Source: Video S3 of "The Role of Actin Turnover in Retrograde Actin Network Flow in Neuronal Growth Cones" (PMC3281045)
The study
The authors image cultured bag cell neurons of the sea slug Aplysia californica, on poly-lysine-coated coverslips, and use drugs to test how actin filament turnover and myosin II activity affect the actin network of the growth cone. They divide the growth cone into a peripheral domain (outer, actin-rich), a transition zone and a central domain.

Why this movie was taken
It is the combined-drug experiment. One growth cone is filmed in a single panel, in vehicle (0.75% DMSO) for 5 min, then 70 µM blebbistatin (myosin II inhibitor) for 10 min, then 70 µM blebbistatin plus 500 nM jasplakinolide (stabilises actin filaments, used to inhibit turnover) for 10 min. Labels in the frames name the treatment. Grey shows injected Alexa-568-labelled actin, by spinning disk confocal microscopy. One frame every 5 s, about 25 min in all. Scale bar 10 µm.

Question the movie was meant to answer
When myosin II is already inhibited, does adding jasplakinolide change the distribution and movement of actin and the position of the network edge, and if so how?

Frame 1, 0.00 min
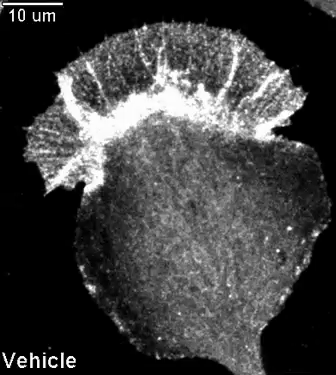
This growth cone, the motile tip of an *Aplysia* bag cell neurite, carries its actin in a broad fan ahead of the axon shaft. In the peripheral domain, a veil of fine actin meshwork is crossed by radial bundles, the roots of filopodia, whose tips barely project past the margin. Behind it, the transition zone holds a dense actin arc that thick lateral bundles join. The central domain shows only a diffuse haze, as expected for a region known to be dominated by microtubules and organelles, with small actin puncta along its rear margins.

From other work, filaments assemble at the leading edge, the network flows rearward, and it is severed and recycled in the transition zone, where myosin II also compresses it into arcs and pulls. A steady edge therefore means assembly balances flow. Blebbistatin will remove the myosin pull; jasplakinolide will then block recycling, testing whether turnover itself sustains flow and edge position.

In vehicle, the network looks intact and spread: the edge is smooth and convex, and the peripheral and central domains are sharply separated. The strong transition-zone band fits ongoing accumulation and contraction, though its signal is saturated, so density there can't be judged. One frame cannot show flow.

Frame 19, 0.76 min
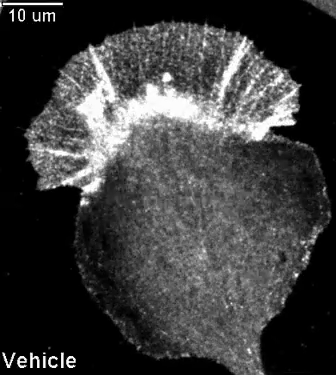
The peripheral actin network is flowing rearward, and assembly at the leading edge is replacing it. The clearest case is the thick bundle on the left flank: its outer end leaves the margin, sweeps inward by roughly 5 to 6 µm and merges toward the transition zone. Veil meshwork and a thin new bundle fill the space it vacates while the edge barely moves, so assembly there keeps pace with flow.

Near the middle of the fan, a dense actin clump travels steadily back into the arc at about 5 µm/min, typical of known retrograde flow in these neurons. A second spot appears from about 0.5 min, grows and drifts the same way; it is probably a buckled or looped bundle condensing, though local new assembly is possible.

Despite this inflow, the transition-zone band does not widen and its left part dims, suggesting that severing and recycling remove actin there, with myosin II probably compressing and drawing in bundles.

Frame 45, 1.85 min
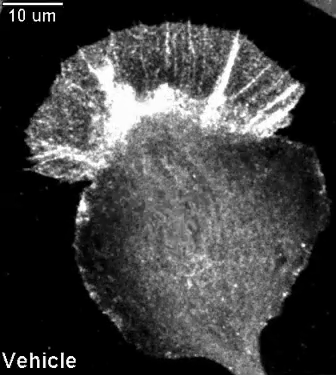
The transition zone keeps gathering and compacting peripheral actin while the leading edge holds its position, so control flow and assembly still balance. The left flank shows this best: its thick bundle fuses with the neighbouring dense mass, then from about 1.5 min its heavy outer part withdraws by roughly 4 µm, leaving a thin, forked connection toward the margin. The mass condenses inward and joins the central arc, probably through myosin II contraction plus flow, though a saturated signal prevents measuring how much actin is gained.

The condensed spot noted earlier enters the arc by about 1.1 min. Another clump appears near 1.3 min and is absorbed by about 1.7 min, so these deliveries are repeated. On the right, a thickening travels inward along a bundle, while fresh radial bundles sharpen mid-fan.

The arc's left part has refilled while its centre narrows, so the earlier dimming was local fluctuation and weaker evidence of net disassembly than I suggested. Still, continued inflow without a widening band favours ongoing turnover.

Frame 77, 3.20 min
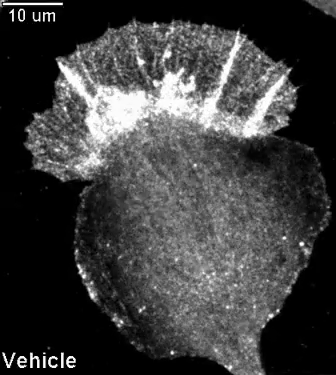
Peripheral actin keeps reorganising into bundles and clumps that the network carries into the transition zone, while assembly keeps the leading edge largely in place. On the left flank, the old bundle's outer remnant is drawn into the arc by about 2.5 min. Beside it, a faint curved strand thickens from about 2.1 min into a new heavy bundle, then straightens. Its speed of growth suggests merging of existing filaments as well as assembly; the straightening probably reflects tension, perhaps from myosin II. On the right, paired bundles coalesce into one, whereas the rearmost left bundles loosen into meshwork.

Mid-fan, clumps appear on radial bundles at about 2.5 min, move back at roughly 6 µm/min and join the arc by 3.2 min, leaving smaller ones behind.

The arc's left part first compacts, then broadens and turns mottled as material arrives. My earlier claim that inflow never widens the band is therefore too strong: its width fluctuates, so delivery and removal probably balance only over time.

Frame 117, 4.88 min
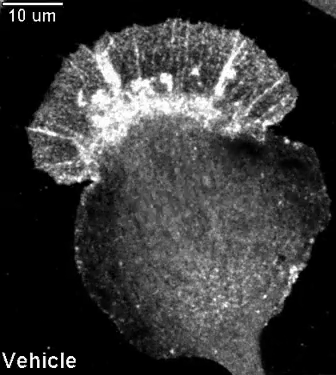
In its last minute in vehicle, the peripheral network keeps flowing rearward, at about 7 µm/min across the whole veil, while individual bundles are dismantled and replaced. On the left flank, the thick bundle's outer end withdraws and its remains join the arc by about 4.0 min, while a neighbouring thin bundle thickens to take its place. The edge recedes slightly at the old bundle's tip and fills the notch beside it, so assembly and flow balance regionally rather than at every point. The heavy right-flank bundle thins to fine strands by about 4.3 min, and new bundles organise from meshwork at the rear left.

A mid-fan clump enlarges while travelling back at about 5 to 6 µm/min and reaches the arc by 4.0 min. Later ones are hooked, one capping a thin radial bundle, which favours buckling over local nucleation.

The arc refills by 4.6 min, then turns patchier and dimmer by 4.9 min, probably as dense actin disperses, though a focus change could contribute. Such fluctuations and this steady inflow are the baseline for blebbistatin.

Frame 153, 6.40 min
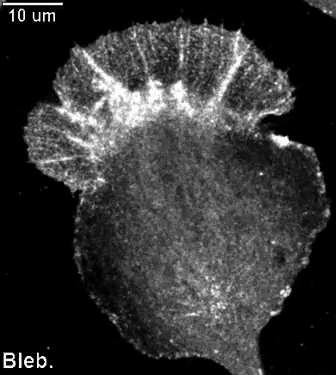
Blebbistatin is now on, and the transition-zone arc is losing its continuity while the peripheral network keeps flowing. The arc first refills and looks compact until about 5.6 min, then dims along its right part and loosens into a ragged patchwork, with strands on the left resolving where there was a solid mass. Dense actin is probably still being recycled while less myosin II activity compacts what arrives; vehicle also produced fluctuations, so persistence will be the test.

A mid-fan clump appears at about 5.4 min and travels rearward at roughly 6 µm/min before slowing as it meets the arc; another follows. Flow has therefore not clearly slowed, so inhibition may be incomplete or assembly may be helping to push the network.

The central leading edge holds, and radial bundles sharpen, with a few tips projecting further. The margin nevertheless indents on the left flank, where new bundles run inward from the cleft, and the right rear notch deepens, so balance fails locally.

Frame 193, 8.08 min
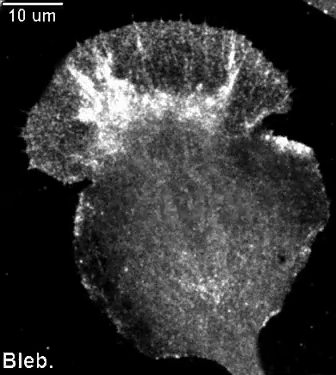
With myosin II inhibited, the peripheral network keeps delivering actin rearward, though its flow has eased from about 7 µm/min in vehicle to a little above 6 µm/min across the whole fan. Some of the pull has therefore probably gone. The transition zone still gathers actin, most heavily on the left. Two thick left-flank bundles pull their outer ends off the margin from about 7.2 min, fray and converge into one broad, ragged mass by 8.1 min. Veil meshwork fills the cleft they leave, so assembly continues there and the indentation I noted was transient. Rearmost left bundles give way to meshwork.

Two mid-fan clumps condense by about 6.9 min, one hooked like a buckled bundle. The more leftward travels back at roughly 5 µm/min and joins the arc by about 7.8 min. Assembly pushing against the edge membrane could sustain most of the flow, but residual myosin activity remains possible.

The arc is again continuous, so its earlier breakup was not a lasting blebbistatin effect. Beside the right rear notch, an actin patch lengthens along the central-domain margin, probably by local assembly.

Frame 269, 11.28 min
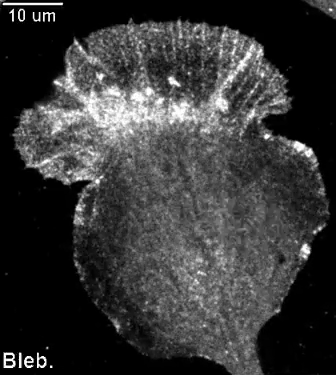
The left-flank actin mass first compacts and then comes apart, so dense actin still turns over with myosin II inhibited. Fraying bundles fuse into one solid mass by about 9.1 min, tethered to the margin by a thick strand. By 9.7 min the edge there has collapsed into a deep cleft with a bright actin node. Local inflow has probably outrun assembly, through flow or residual contractility.

From about 10.2 min the node withdraws and the mass loosens, leaving a mottled arc and thin bundles by 11.3 min. Severing and depolymerisation probably dominate, though some actin evidently spreads sideways. The cleft remains while the lobe behind it extends by about 1 to 1.5 µm, so indentation on this flank is recurrent.

The veil now flows at about 6 µm/min, some 15% slower than in vehicle and slowest on the left, where it dips to about 5. Losing the myosin pull probably costs this modest fraction, while edge assembly supplies most of the rest. Mid-fan clumps still reach the arc, and the central edge holds, so assembly has eased in step with flow. Fine radial bundles multiply on the right, probably as meshwork and the heavy bundle there reorganise.

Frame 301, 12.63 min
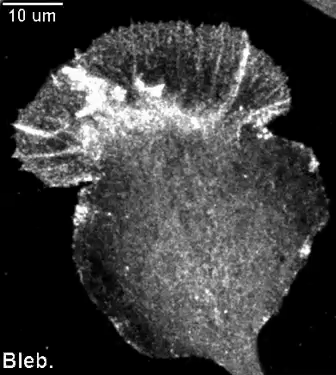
With myosin II inhibited, the left flank rebuilds its dense actin mass, so the loosening I described was one phase of a cycle rather than lasting loss. Two bundles bounding a patch of meshwork converge at their outer ends, thicken by 11.7 min and fuse by about 12.0 min into a heavy strand joined to the arc. Flow probably sweeps them together and crosslinkers zip them, though residual myosin may help. By 12.6 min its outer end has become blunt but still reaches the margin.

The lobe behind advances and fills the old cleft while the fan's left shoulder recedes by about 1.5 µm, so the edge reshapes locally. New radial bundles form in the lobe, and actin gathers along its base, extending the arc rearward.

Mid-fan, one clump joins the arc at about 6 µm/min; two newer ones follow at about 4 to 5 µm/min, merging on the way. On the right, fine bundles give way to one thick bundle, probably by coalescence. The veil keeps flowing at about 6 µm/min, so the modest slowing under blebbistatin has levelled off, with the central edge nearly fixed.

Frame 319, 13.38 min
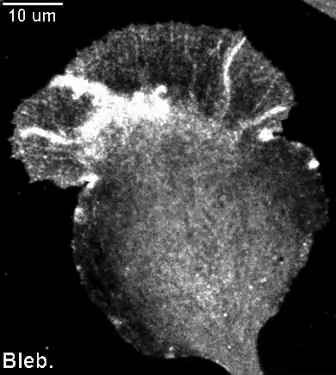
With myosin II inhibited, the network still condenses actin in the transition zone, now mostly on the left. The two mid-fan clumps join the arc and by about 13.0 min fuse with the left-flank mass into one saturated band; small knobs and a hooked strand then appear on its front, probably buckled filaments. The arc's right part dims meanwhile, which suggests disassembly outpaces delivery there.

The left-flank strand stays anchored near the margin, its outer end shifting rearward along it by about 2 to 3 µm as meshwork fills in ahead. In the lobe behind, a bundle thickens, lengthens inward and becomes wavy while a thinner neighbour fades, probably by merging or disassembly.

The heavy right-flank bundle keeps its outer end at the margin while its middle bows about 2 µm toward mid-fan. Uneven flow or compression could bend it, perhaps more easily with less myosin tension, though vehicle also had curved bundles. The central edge barely moves.

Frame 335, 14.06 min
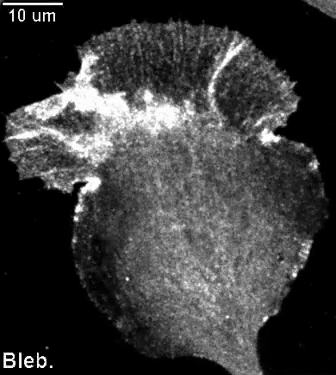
With myosin II inhibited, the left flank repeats the cycle it went through at about 9.7 min: dense actin moves inward and the margin collapses with it. The strand's outer end, which had only shifted along the edge, now retreats by roughly 3 µm as a cleft opens between fan and lobe. From about 13.6 min a dense spike lengthens along the cleft's fan side, probably as edge meshwork is swept together, then frays by 14.1 min as fine protrusions reappear. Flow has probably outrun assembly here; residual contractility is possible. The lobe extends by about 1 µm, so assembly still outpaces flow nearby.

The mid-fan hook sinks into the arc, and another clump follows at roughly 4 to 6 µm/min. The fused band then loosens between its left and middle masses, consistent with continuing turnover.

The right-flank bundle bows about 2 µm further and gathers in a thinner neighbour, suggesting sideways sweeping and zippering. The central edge holds.

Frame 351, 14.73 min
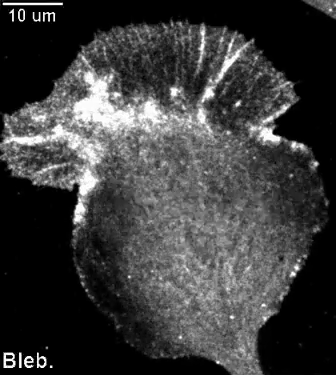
Nearly ten minutes into blebbistatin, the left flank moves from collapse to repair. Assembly fills the cleft between fan and lobe with meshwork, advancing that margin by about 1.5 to 2 µm and smoothing it, so its retreat was again temporary. The dense spike leaves the edge, becomes a branched knot by about 14.4 min and moves rearward at roughly 5 to 6 µm/min into the arc. Meanwhile the lobe's thick front band thins to mottled meshwork and the arc's middle part dims, probably through severing and depolymerisation, with some dispersal.

A mid-fan spot appears at about 14.4 min, enlarges and travels back at 6 to 7 µm/min. Flow and turnover therefore both persist just before jasplakinolide, probably driven by edge assembly, though residual myosin remains possible.

The right-flank bundle straightens along its outer length while its base thickens and kinks toward mid-fan. A thinner strand separates beside it and a neighbouring radial bundle sharpens, so bundling there is reversible. The central edge holds.

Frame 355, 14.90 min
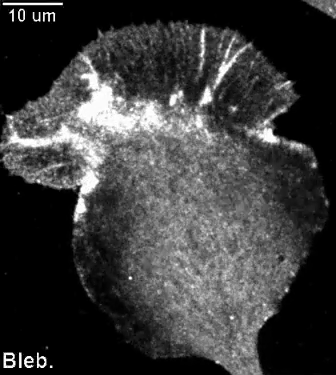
With myosin II inhibited, the network still carries actin rearward and recondenses it, though this interval spans only about ten seconds. On the left flank, the thin strand running in from the fan's shoulder thickens, its knob fuses with the arc's dense mass, and a short side branch appears by 14.9 min. Flow probably sweeps filaments together and crosslinkers bind them, so the turnover seen there was again followed by regathering.

The mid-fan spot becomes two-lobed as it moves back by roughly 1 to 1.5 µm, probably a buckled bundle folding. A spot beyond the right-flank bundle moves back similarly, and that bundle's base gathers into a wedge, separating from the actin behind it. In the lobe, the bundle's outer end forks near the margin.

The central edge holds. Peripheral meshwork looks dimmer, but a focus change could explain that, so it is weak evidence for disassembly.

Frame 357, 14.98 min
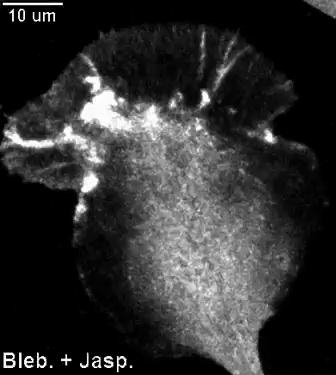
Jasplakinolide has now been added to the blebbistatin, but the actin network keeps essentially the same layout five seconds later. The left-flank mass, the lobe's front bundle, the two-lobed mid-fan clump and the radial bundles are nearly where they were, and the central edge holds.

The peripheral meshwork and the thin rear margins dim together while the thicker central domain brightens and looks more textured. A focal plane shifted upward, probably during solution exchange, explains this better than biology: thin lamella would drop out of focus while thick cytoplasm and tall actin masses stay in it. Actin moving between domains, or peripheral filaments disassembling, is unlikely this fast, and a filament stabiliser should not cause such loss.

This frame is therefore a positional baseline rather than a drug response. If jasplakinolide blocks recycling, assembly should falter as free actin subunits run short; slower clump movement, persistent dense actin or a retreating edge would be the signs to look for.

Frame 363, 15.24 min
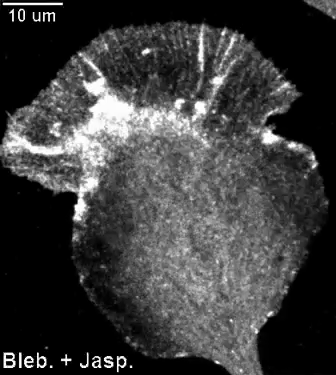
Rearward flow continues in the first 15 s or so of jasplakinolide plus blebbistatin, with no sign yet that blocked turnover has slowed the network. The two-lobed mid-fan clump moves back by about 1.5 µm, or roughly 6 µm/min, and rounds up at the arc's front as it had before the drug. A bead appears on the right-flank bundle. About 5 µm behind the central edge, a small actin spot forms near 15.15 min and lengthens into a short rod, probably a buckled bundle. Jasplakinolide is known to promote nucleation, but similar clumps formed in vehicle.

Peripheral meshwork, radial bundles and rear margins all reappear together while the central-domain haze dims. This supports a focus shift that has now largely recovered, so the dimming at 14.9 min should no longer count as evidence of disassembly. The arc's apparent filling is largely suspect for the same reason.

The central edge holds, so assembly still matches flow; the drug has probably had little time to act.

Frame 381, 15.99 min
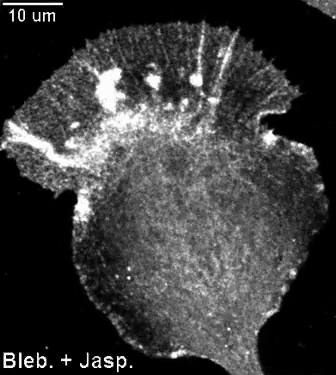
Jasplakinolide has begun to slow the peripheral network within its first minute. The veil meshwork, which moved at about 6 µm/min under blebbistatin, drops to roughly 5 µm/min by 15.4 min and near 4 µm/min by 16 min, in every part of the fan. Flow had been steady for several minutes, so loss of turnover is the likely cause: fewer recycled subunits would feed the assembly that drives flow. The central edge holds with more tips projecting, so assembly still matches the slower flow.

Actin condenses at the same time into several large clumps ahead of the transition zone. The mid-fan rod enlarges and its centre moves back at 6 to 6.5 µm/min, faster than the surrounding meshwork, probably because it also gathers filaments at its rear. A new clump forms on a radial bundle near 15.5 min and follows. On the left flank, the knob grows to roughly 7 by 3 µm yet hardly moves rearward. Stabilised filaments or added nucleation could explain this clumping, but vehicle also produced clumps.

The arc behind the knob loosens and the band at the lobe's base fades, so dense actin is still dismantled or dispersed. The lobe's bundle thickens to reach the arc, and the right rear notch rounds out into a deeper bay lined by actin.

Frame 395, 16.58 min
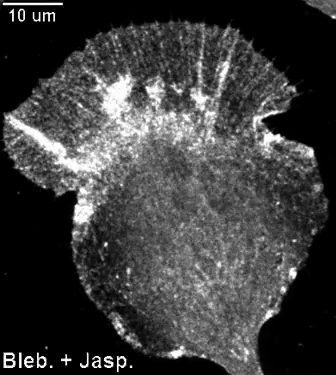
Rearward flow keeps falling under jasplakinolide plus blebbistatin and has now lost about 40% of its blebbistatin speed: the veil moves at roughly 3.6 µm/min, on both flanks and mid-fan alike. The mid-fan clump, which had been outrunning the meshwork, now moves with it at about 3 µm/min. Its neighbour on the radial bundle still covers about 5 µm/min. Slowing this uniform, right up to the edge, points to weaker assembly rather than drag near the arc.

The solid clumps loosen rather than keep condensing: the left-flank mass becomes mottled and spiky as it shifts rearward and toward mid-fan by roughly 2 µm, and its base blends into the arc. This weakens my suggestion that larger clumping was a jasplakinolide effect. The arc itself becomes more even and diffuse, probably because arriving filaments spread out without strong compaction and, if turnover is falling, are removed less readily.

In the lobe, the kinked bundle straightens, while fine radial bundles sharpen across the fan. Small streaks appear in the central domain and the axon neck, and actin brightens along the rear left margin, though a slight focus change could contribute. The central edge holds, so assembly still balances flow there.

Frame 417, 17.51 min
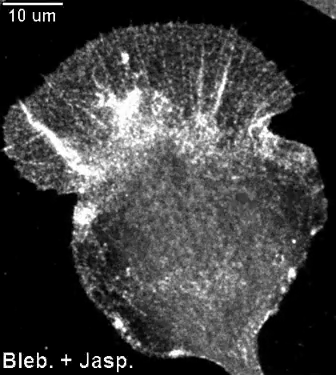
Rearward flow slows further under jasplakinolide plus blebbistatin: the veil now moves at about 2.7 to 3 µm/min, half its blebbistatin speed, out to the leading edge. The left-flank mass moves back and toward mid-fan at about 2 to 2.5 µm/min, and its mid-fan neighbour moves at about 2 µm/min while loosening into meshwork. Only the clump near the right-flank bundles still covers roughly 4 µm/min, and it disperses into the arc. Stabilised filaments are probably leaving fewer free subunits for assembly-driven flow; drag near the arc may add to the slowing of clumps there.

Filaments still gather: a side branch of the left mass condenses and is reabsorbed, and a new spot forms about 5 µm behind the edge by 17.2 min, probably a buckled bundle. The right-flank bundles thin along their outer few micrometres, so replacement at their tips may be weakening.

The lobe's bundle sweeps its outer end about 3 µm along the margin toward the fan as meshwork fills in behind it, and the right notch partly fills. Local assembly therefore continues, and the central edge holds.

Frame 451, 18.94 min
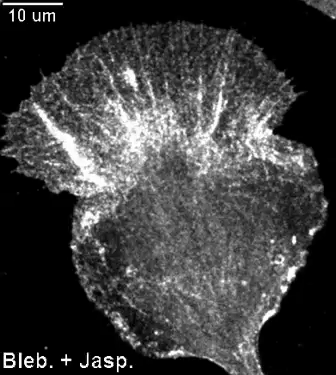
Rearward flow keeps declining under jasplakinolide plus blebbistatin, and the veil now moves at about 2.5 µm/min. The mid-fan spot folds into a hook by 17.8 to 18.0 min, probably as a bundle buckles, then condenses and moves back at that same 2.5 µm/min, well ahead of the arc, so the network carries it and drag near the arc is not the cause. The right-flank bundle's dense part shifts back at roughly 2 µm/min while its outer part fades, and the lobe bundle's outer end moves inward by about 2.5 µm.

The central edge and left shoulder still hold, so assembly there has probably slowed in step with flow, as expected if stabilised filaments return fewer subunits. Beside the lobe's bundle, the lobe margin recedes by about 1 µm, and the fan and lobe margins become ragged with projecting tips, suggesting patchier assembly.

The left-flank mass frays into the transition zone, which becomes broader and streakier and spreads back over the central domain. Arriving filaments probably spread out without myosin compaction, and slower removal may add to this. Fine filament bundles also become visible across the rear central domain and along the axon neck.

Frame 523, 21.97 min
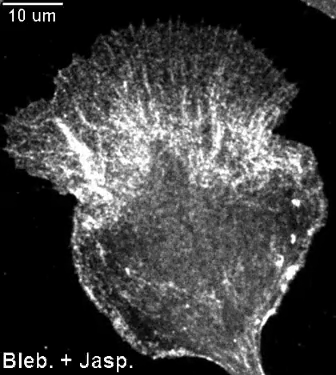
Retrograde flow slows further, from about 2 to 1.4 µm/min across the veil, and with myosin II inhibited the incoming actin spreads rather than compacting. The mid-fan clump covers about 2 µm/min, unravelling into streaks as it reaches the transition zone. The right-flank bundle drifts back at only 1 to 1.5 µm/min. A new clump seen mid-fan at 19.4 min fades by about 20 min without being delivered, so filaments can still come apart or disperse.

The transition zone becomes a broad, mottled belt of short radial strands, and the gap on its right fills. This lasts longer than the earlier fluctuations and probably reflects slower severing and recycling as well as weak compaction. Ahead of it, the outer meshwork dims, as expected if fewer recycled subunits feed assembly.

The central edge nevertheless holds, with tips projecting by up to 1 µm, so assembly has probably fallen in step with flow. At the fan–lobe junction, the margin recedes about 3 µm as the lobe's bundle withdraws. Unlike earlier clefts, this one opens gradually and has not refilled, suggesting weaker repair.

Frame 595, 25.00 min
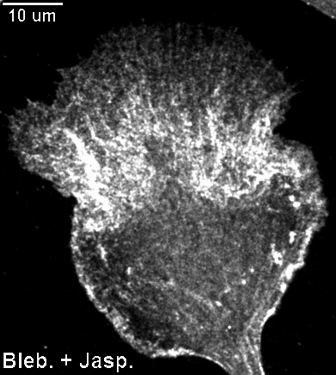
With myosin II inhibited and jasplakinolide present, retrograde flow no longer falls but settles at a slow creep of about 1.2 µm/min across the veil. The right-flank bundle and mid-fan streaks drift rearward at about 1.1 µm/min and the lobe's bundle at about 0.6 µm/min, with no fast delivery of new clumps. Assembly probably continues slowly on the few subunits still available.

The transition-zone belt pushes about 1.5 µm further into the central domain on the right, and a bright rim gathers at its rear by 24 to 25 min. Mid-fan, meshwork spreads about 2 µm into the central-domain tongue, leaving an actin-poor pocket. Filaments are probably arriving faster than they are severed. Weak compaction alone, which I invoked earlier, cannot explain this belt, since compact arcs formed under blebbistatin alone.

The central margin stays close to its old position, marked by persistent tips, but between the tips it appears to fall back by about 1 µm in the last two minutes, where the signal is faint. The right shoulder recedes by about 1.5 to 2 µm, the lobe by about 1 µm, and the fan–lobe cleft widens. Assembly therefore now falls slightly short of even this slow flow. Outer meshwork stays dim, which fits subunit shortage. Bleaching alone would not dim it while the belt brightens.

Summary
The peripheral actin network is a treadmill: filaments assemble at the leading edge, flow rearward and are dismantled around the transition zone. In vehicle (0 to about 5 min), the veil flowed at about 7 µm/min into a compact arc while the central edge barely moved, so assembly matched flow. Myosin II is known to help pull this network, and blebbistatin is reported to slow flow, lengthen bundles and weaken arcs (PMC7563147). Here blebbistatin (about 5 to 15 min) slowed the veil only to about 6 µm/min, steady from 7 to 15 min. The arc repeatedly loosened and re-formed, its rear creeping back by 1 to 2.5 µm. The left flank cycled between clefts and repair while its lobe advanced. Edge assembly probably drove most of this flow, though residual myosin is possible.

With jasplakinolide added (from about 15 min), flow fell within half a minute, to about 4.4 µm/min by 16 min, 2.5 by 18 min and a plateau near 1.2 from 22 min. Large clumps formed by 16 min and then unravelled; the arc became a broad mottled belt and the outer meshwork dimmed. This suggests that filaments were removed slowly and returned few subunits for assembly.

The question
Largely answered for this cell. After jasplakinolide was added, actin shifted rearward: the compact arc became a belt reaching about 9 to 11 µm further into the central domain by 25 min (about 6 µm mid-fan), while the outer meshwork lost more than half its signal. Flow fell by about 80%, abruptly after a steady blebbistatin baseline, so drift in blebbistatin is unlikely to explain it. The central edge stayed within about 1 to 1.5 µm, although the flanks receded and a left cleft persisted.

In the paper's jasplakinolide-only movie (Video S1), flow falls by a similar fraction, from about 4.6 to 1 µm/min, but the network pulls 8 to 12 µm away from the old margin in about 9 min. Slowing therefore does not need active myosin II, whereas retraction of the network edge probably does. Each condition is one cell, so this contrast is suggestive. Bleaching or focus cannot explain all of the peripheral dimming, because the belt brightened meanwhile.

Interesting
1. The left margin repeatedly opened clefts as bundles and dense actin withdrew (about 6.4, 9.7 and 14 min), then refilled within a few minutes. The late cleft, opening from about 19.5 min, did not. Repair may need recycled subunits. I am fairly sure of the pattern, less of the cause. Test: compare repair times with jasplakinolide, with and without extra actin monomer.

2. Mid-fan clumps were often hooked before moving rearward, in vehicle, blebbistatin and both drugs. Radial bundles may buckle where the flow carrying them slows, independently of full myosin activity. Moderately sure; local nucleation is the alternative. Test: speckle tracking for compression, with barbed-end labelling of clumps.

3. From about 16.5 min, actin brightened along the rear left margin and formed streaks in the axon neck, later also fine bundles across the rear central domain, away from the treadmill. The signal built up gradually and persisted, while the central haze faded. Jasplakinolide may stabilise or nucleate filaments there, or relaxed cortex may reorganise; a focus change could contribute. Test: z-stacks, with blebbistatin-only and jasplakinolide-only cells filmed equally long.

